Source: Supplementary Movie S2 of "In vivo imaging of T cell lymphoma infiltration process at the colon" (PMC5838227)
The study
The authors inject fluorescent mouse T-cell lymphoma cells (EL4) into the tail vein of C57BL/6J mice with an intact immune system, and use two-photon microscopy to follow single cells in the colon of the anaesthetised animal, with the abdomen opened and the colon brought out.

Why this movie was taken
It is a close-up, at single-cell scale, of EL4 cells in small blood vessels of the colon, 10 days after injection of 5x10^5 cells. Green is EGFP, stably expressed by the EL4 cells and filling them, so it shows their outline. In the study vessels were labelled with red rhodamine B-dextran, but no red is visible in the two frames checked, so vessel walls may not be seen. Single panel, 60 frames, 25x objective. The supplement says imaging lasted 1 h; the matching figure describes 28 min with measurements every 1 min, so the frame interval is uncertain. No clock or scale bar is seen.

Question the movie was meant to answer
How do individual EL4 cells in small colon vessels behave over time, in position, in shape and in relation to neighbouring EL4 cells?

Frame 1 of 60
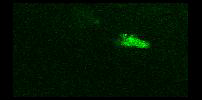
The system is a mouse T-cell lymphoma spreading through the blood into the gut wall. EL4 cells injected into a tail vein ten days earlier have had time to circulate, lodge and possibly divide, and some now sit in the small vessels of the colon. Normal T cells enter tissue by slowing on the endothelium through selectins, arresting when chemokines activate their integrins, then crawling on actin-driven protrusions and squeezing through the wall; lymphoma cells often keep much of this machinery. In mouse liver, EL4 cells narrower than the sinusoids still stuck to their walls, with P-selectin involved [PMC2364062]. Following position, shape and neighbours should show whether these EL4 cells drift with flow, stick, crawl or gather.

At the start, EGFP fills one compact, elongated body, broad at one end and tapering at the other. Lymphocytes carried freely in blood are roughly round, so this shape suggests a cell that is squeezed by a narrow capillary or polarised for crawling, though two EL4 cells pressed end to end could look the same, as no boundary can be resolved. It is scanned as one unbroken body, which hints that it is held or slow, but its edges are ragged and one frame cannot show that. A very faint patch some distance away may be another EL4 cell out of focus, or only tissue autofluorescence. With no dextran signal visible, the vessel wall, and whether the cell is inside it, must be inferred.

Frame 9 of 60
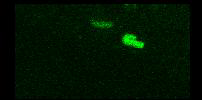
The EL4 cells are holding on in the vessels rather than being carried off, and one of them is moving. Even slow capillary flow would sweep a free cell away between frames tens of seconds apart, so the bright cell staying in place points to adhesion, wedging in a narrow lumen, or both. Its far end draws back slightly and its body settles into a round lobe with a stubby, narrower extension. That fits an attached cell reshaping its actin cortex, but two touching cells remain possible, and motion blur probably exaggerated the earlier taper.

The faint patch now reads as a second EL4 cell, not autofluorescence. Its EGFP brightens, probably as it enters the focal plane, since expression is stable. By frame 9 it is long and thin, with its near end advanced toward the bright cell, as expected of slow crawling or squeezing along a narrow vessel. Whether it is attracted to the bright cell or simply follows the vessel cannot be told yet. A third EL4 cell may lie at the field's edge, where tissue motion brings it in and out of view.

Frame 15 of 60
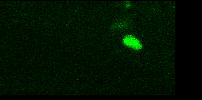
One EL4 cell stays lodged and rounds up while its neighbour closes in on it by a sudden step rather than a steady crawl. The second cell lies still at first, shifts most of its own length toward the bright cell between two frames, then pauses alongside, still long and thin. A move-and-stop pattern fits a cell wedged or loosely attached in a narrow vessel, freed briefly by a pulse of flow or its own contraction, and then caught again. Slow crawling, suggested earlier, now looks less likely. Its late fading probably means it has left the focal plane, and no contact is visible.

The bright cell becomes one compact oval mainly by filling the step beside its extension: the round lobe spreads forward along it while the extension's tip draws back by a similar small amount. The area of the cell hardly changes, so cytoplasm is probably being redistributed within one cell rather than simply withdrawn from a protrusion, though a tilt or two overlapping cells could look similar. Its fixed position was weaker evidence of adhesion than I said, because the movie appears aligned on it; better support is its nearly constant spacing from the possible third cell.

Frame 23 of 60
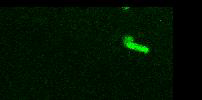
The lodged EL4 cell forks into two arms and then shifts its body into one of them, as an actively migrating cell does when it tests two paths. Its oval body first spreads and notches at one end, then opens into a hairpin whose arms stay joined at the bend. One arm then shortens to a stub while the other grows longer and thinner. Dendritic cells at channel forks extend into both branches and use actomyosin contraction to retract the losing protrusion [PMC7265309]; here the cell may similarly straddle a capillary fork or a tissue post. Two overlapping cells sliding apart remain possible, but the unbroken bend favours one. Division is unlikely, as nothing separates.

The second EL4 cell glides past the bright cell instead of joining it, advancing by small steps over frames 16 to 20, so I dismissed crawling too soon. In frame 21 a compact, bright cell with a faint trail appears about one cell length farther along. It holds almost still through frame 22 and is gone in frame 23. It is probably the same cell, having jumped ahead and caught again before being swept away or leaving the focal plane; a different cell could look identical, but the two-frame pause shows it was not simply streaming past.

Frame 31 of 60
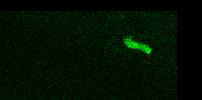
The lodged EL4 cell finishes resolving its fork: it withdraws the losing arm and becomes a single, nearly straight rod. The stub narrows and shortens gradually until only a small nub remains at the bend, while the far tip of the winning arm extends slightly. This slow, one-sided loss fits actomyosin contraction drawing cytoplasm out of one protrusion into the rest of the cell. The stub could instead be tilting out of the focal plane, since the cell's EGFP also becomes a little dimmer and patchier. Nothing slides off or separates, which again favours one cell over two.

So far the cell has repolarised more than it has travelled. When the third EL4 cell reappears at the field's edge, its distance from the bend is almost unchanged, so both are probably still held in place. The rod's even width suggests a cell moulded by a narrow capillary, though no vessel wall is visible to confirm it. The second EL4 cell does not return, and no cluster forms.

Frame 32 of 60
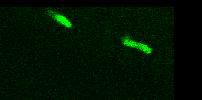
Another EL4 cell comes into view within one frame interval, while the lodged cell stays where it is. In the previous frame this spot held no EGFP; now it holds a bright, elongated body with a blunt end pointing roughly toward the lodged cell and a fainter, narrow tail trailing away. The image field also shifts, but the body lies well inside tissue already in view, so sideways motion alone does not explain it. Flow may have delivered the cell, which then caught in a narrow vessel, or it may have moved up or down into the focal plane.

The tapered shape could reflect a polarised cell with a trailing uropod, squeezing by the capillary, or smear from movement during the scan; one frame gives no direction. It could be a newcomer or one of the EL4 cells seen before. The lodged rod keeps its shape, with its nub fainter, and the two cells remain well apart.

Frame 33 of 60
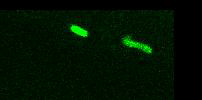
The newly arrived EL4 cell is travelling toward the lodged one, blunt end first, and has not simply caught where it appeared. Assuming it is the same cell, it advances roughly one body length in one frame interval, closing about a third of the gap. Free capillary flow would carry a cell much farther in that time, so something restrains it: adhesion to endothelium, friction in a narrow lumen, or both. Fast crawling could cover this distance, as could a halting push by blood flow; one step cannot separate them.

The faint tail is gone and the cell is now a compact, bright capsule. It may have retracted a trailing uropod, or the tail may have been motion smear or out of focus. Its long axis also swings slightly toward the lodged cell, as if following a curving vessel, so attraction need not be involved. The lodged rod keeps its position, length and width but looks slightly dimmer and patchier, possibly from a small focus shift. The cells do not touch.

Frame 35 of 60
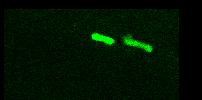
The arriving EL4 cell keeps advancing on the lodged one, but in uneven steps, and it stretches as it goes. It first moves about a third of a body length, then about three-quarters of one, leaving a gap less than half as long as its own body. After the larger earlier step, this fast-slow-fast pattern argues against steady carriage by flow. Flow pulses working against adhesion or wall friction would produce it, but so would active crawling, since T cells in lymph nodes also move by stop-and-go, with pauses that coincide with calcium signals [PMC5747518].

The cell lengthens by about a quarter without obvious thinning, and its front gains slightly more ground than its rear. This fits protrusion ahead of a slower rear, or shaping by a narrow lumen, although tilting into the focal plane could add apparent length. Its axis now nearly lines up with the lodged rod, so both probably occupy one capillary path. The lodged cell holds its place and its faint nub, showing no clear response, and a dark gap still separates them.

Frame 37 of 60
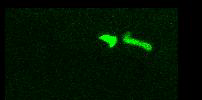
The arriving EL4 cell stalls just short of the lodged one and bunches up against whatever stops it. Its front gains very little ground while its rear keeps coming, so the body shortens by about a quarter, broadens at the front and tapers behind. By frame 37 a blunt lobe projects sideways from that front, off the line toward the lodged cell. Flow or rear contraction pushing cytoplasm into a blocked front would produce this. The lobe could also be an actin-driven protrusion probing a side branch. Motion smear exaggerates the broadening in frame 36, since the lodged rod thickens in that same frame and recovers in the next, but the lobe is sharp one frame later.

A front this wide needs more room than a narrow tube, so the cell may be at a junction or wider segment, which weakens my single-capillary reading. The obstacle is unseen: a vessel bend, an unlabelled blood cell or an out-of-focus part of the lodged cell are all possible. The lodged rod stays put and keeps its nub, and a dark gap remains, so contact is not shown.

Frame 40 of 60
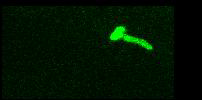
The arriving EL4 cell breaks its stall, closes on the lodged cell and swings crosswise against its end. It first stays almost in place with its side lobe kept, then by frame 39 pushes a pointed tip toward the lodged cell, giving a three-cornered shape. One frame later the lobe is no longer distinct, and the body has moved over half its length and turned sharply, with a slight waist. A new protrusion outcompeting the lobe, followed by contraction of the rear, would explain this slow-then-fast order. A pulse of flow freeing a caught cell remains possible.

The cell extends to the side opposite its former lobe, where the lodged cell's nub lay, so it is probably turning into the branch that the nub once occupied. The nub is hidden or withdrawn. The outlines now meet along a thin, dim seam: this is the first apparent contact, though overlap at different depths could mimic it. The lodged rod bends slightly but is not displaced.

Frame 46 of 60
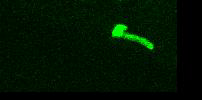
The arriving EL4 cell stops travelling and starts probing beside the lodged one. By frame 41 it carries a thin process from the flank facing along the rod, angled over the rod but separated from it by a dark gap. The process lasts about four frames, too long for motion smear, then shortens and merges into a compact body by frame 45. One frame later a broad, blunt lobe pushes out on the same side. A slender actin-rich protrusion that tests a path before cytoplasm follows would explain this order, as would a membrane tether pulled taut by flow; the process could also be part of the lodged cell.

Meanwhile the arriving cell's opposite end draws in and the body rounds, so my suggestion that it was turning into the nub's old branch is not supported. The two cells stay side by side at a dim seam, which makes a chance passing overlap less likely but does not prove adhesion. The lodged rod keeps its length and gentle bend, with no clear response to its neighbour.

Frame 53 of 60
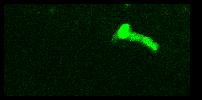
The arriving EL4 cell gives up its probing and contracts into a compact body, yet stays beside the lodged cell. The lobe reaching over the rod shrinks by frame 48 and is gone one frame later, so my suggestion that cytoplasm was following the tested path did not lead to migration that way. The body then shifts between wedge, oval and nearly round, as expected of a cell whose cortex keeps contracting without a stable front.

From frame 49 a dim patch persists on its flank away from the rod, where a bright corner had been. This could be a thin process left as cytoplasm withdrew, part of the cell out of focus, or the lodged cell's old nub showing again.

The lodged rod keeps its length and its distance from the third EL4 cell whenever that cell comes into view. Its EGFP is about a tenth weaker near the seam than in the far half in most of these frames, including 52 and 53, but the balance briefly reverses in frame 51. A fluctuation this small and reversible fits slight tilting or refocusing, and does not show cytoplasm moving away from the contact. The pairing has now lasted about fourteen frames, which favours adhesion or shared trapping over a passing encounter.

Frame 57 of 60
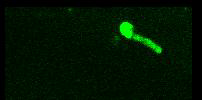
The arriving EL4 cell makes another brief attempt to probe past the lodged cell, then rounds up again without leaving it. From nearly round in frame 54, with a thin dark seam separating it from the rod, it grows a short, hooked projection over the rod in frame 55. This sharpens to a point one frame later and is gone by frame 57, leaving a smooth, egg-shaped body that tapers toward the rod's end. Repeated protrusion on this flank, followed each time by retraction, fits an active actin cortex that cannot establish a lasting front, though pulses of flow could also deform a held cell.

The dim patch stays roughly in place, and by frames 56 and 57 a darker gap separates it from the body that it had merged with in frames 54 and 55. The patch is therefore less likely to be a process of the arriving cell, and more likely the lodged cell's old nub or another out-of-focus cell. The lodged rod looks slightly thinner and straighter, perhaps from a tilt, but holds its length.

The pair is not alone: a small, faint EGFP body lies near the field's edge, toward the side from which the newcomer came. It shifts little at first, then moves on by frame 57, while another dim body at the opposite corner stays put. These may be further EL4 cells only partly in focus, and neither joins the pair.

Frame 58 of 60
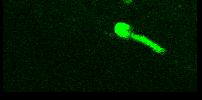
The two EL4 cells remain paired, and neither changes as much as it first appears. The lodged rod looks roughly 15% longer and brighter along most of its length, but in this same frame the newcomer also broadens along the same direction and the imaged field itself spans slightly more width. Widening shared by both cells and the field points to sideways tissue motion while the frame was being built, so this is weak evidence of stretching along a lumen; the frayed far tip fits the same cause. Because EGFP is stable, the one-frame brightening more likely means the cell has levelled into the focal plane.

The arriving cell loses its taper toward the rod and looks blockier, with a small notch in the flank where it had probed. The notch could be cortical contraction or pressure from something unlabelled, while part of the broadening is probably that motion. A thin dim seam still separates the cells, so they show no fusion or clear parting. The dim patch has nearly vanished, probably through the same focus shift, while the third EL4 cell reappears as the field moves.

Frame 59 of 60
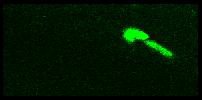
The arriving EL4 cell makes its boldest attempt yet to get past its neighbour, pushing a broad, tapering lobe along the line of the lodged rod within one frame interval. Its body lengthens by well over half, and EGFP fills the lobe while a rounded rear stays behind. The lobe emerges from the flank that was notched one frame earlier and had probed twice before. The distance from this rear to the rod's far tip hardly changes, so the cell is extending rather than travelling. Actin-driven protrusion with rear contraction would do this, as would a pulse of flow moulding a held cell; the sideways motion suspected one frame earlier may still exaggerate its length.

The lodged rod looks about 15% shorter than one frame earlier, but this only returns it to its length in frame 57. The extra length last frame was therefore transient, and the rod need not have been pushed back or hidden by the lobe, although some overlap at the seam remains possible. Its EGFP is dimmer and patchier again, so last frame's gain was probably a focus effect, not stretching. The seam is now oblique, but the cells remain paired.

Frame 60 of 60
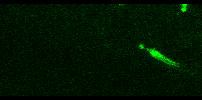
The paired arrangement is suddenly lost from view: the arriving EL4 cell's large body disappears within one frame interval, leaving about one cell's worth of EGFP. Flow may have detached and carried it off, or it may have dropped out of the focal plane. The plane or tissue has clearly changed as well, because a different EL4 cell, only a dim patch near the field's far corner over the preceding frames, is suddenly bright while the third EL4 cell is just a faint trace at the edge. In mouse liver, arrested EL4 cells were not seen to detach again [PMC2364062], but the colon may differ, so neither explanation is shown.

The remaining rod has shifted along its own axis, away from where its neighbour lay, by about half its length relative to both edge cells. It may have slid along its vessel, helped by the same flow or its own crawling, or the tissue may have deformed between planes. Its total EGFP and length are close to the lodged cell's, which favours that identity, although the newcomer drawn out in its place cannot be excluded. The rod is thicker at its near end and tapers away from it.

A small EGFP bead, joined to the near end by a faint thread, holds about a tenth of the signal. It could be the last in-focus part of the vanished cell, a stretched tether or fragment, or the rod's own trailing tip.

The movie ends with one cell in view, displaced rather than clearly held, and its partner's fate unresolved.

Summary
EL4 lymphoma cells reach the colon through blood. To stay in its small vessels, a cell must wedge in a narrow lumen or grip the endothelium, while its actin cortex lets it reshape and crawl. In mouse liver, EL4 arrest relied on adhesion involving P-selectin rather than on size [PMC2364062]. Times are given as frames because the interval is uncertain.

One EL4 cell stays lodged for nearly the whole movie. It rounds up (frames 1–15), forks into two arms (by frame 23), then withdraws one arm and becomes a rod (frame 31). A second cell passes nearby without joining it; a compact cell, probably the same one, pauses farther on (frames 21–22) and is gone in frame 23.

Another EL4 cell appears at frame 32, advances in uneven steps, stalls with a side lobe (frame 37) and first seems to touch the rod at frame 40. The two remain side by side for about twenty frames, while the newcomer repeatedly extends and retracts protrusions. At frame 60 its large body is no longer visible, leaving a rod, displaced by about half its length, and a small bead. A previously dim cell at the field's corner turns bright in the same frame, so a change of focal plane is involved; detachment and focus loss both remain possible.

Active crawling, flow pulses and confinement probably all contribute, but the movie does not separate them.

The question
The movie answers this partly. Individual EL4 cells behave differently: one holds its place while remodelling from oval to fork to rod (frames 15, 23, 31), whereas others move past or toward it (frames 15–23, 32–40). Shape changes accompany both staying and travelling. Two cells become close neighbours and remain so from frames 40 to 59, then the pairing is lost from view (frame 60). No larger cluster forms, although faint further bodies move at the field's edge (frames 53–57).

Position relative to the vessel is not answered, because no wall is visible. Adhesion between cells, attraction, speed in real units and crossing of the wall are also unresolved, and only a few cells are seen. Tissue motion sometimes broadens both cells at once (frames 36, 47 and 58), so size changes confined to one frame are not reliable.

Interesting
First, the lodged cell forks, then keeps one arm (frames 15–31). It may be choosing between vessel branches through competing protrusions, as dendritic cells do at channel forks [PMC7265309]. I am moderately confident that this is one cell, less so about the vessel fork. Volumetric imaging with labelled vessels and an F-actin reporter, with and without myosin inhibition, would test this.

Second, the newcomer stalls and stays beside the lodged cell (frames 37–59). A lodged EL4 cell might trap later arrivals and seed a group. Persistence is fairly clear in projection; adhesion is uncertain. Comparing dwell times at occupied and empty sites, with blood flow measured and adhesion molecules such as LFA-1 or P-selectin blocked, would separate adhesion from obstruction.

Third, when the newcomer disappears, the rod is found shifted along its axis with a bead on a faint thread at its near end (frame 60). The rod may have slid along the vessel as its neighbour left, or the tissue may have moved between planes; the bead could be a membrane tether, a shed fragment or the rod's own tip. Confidence is low, from one frame. Faster z-stacks with two differently coloured EL4 populations would show which cell moved and which owns the bead.

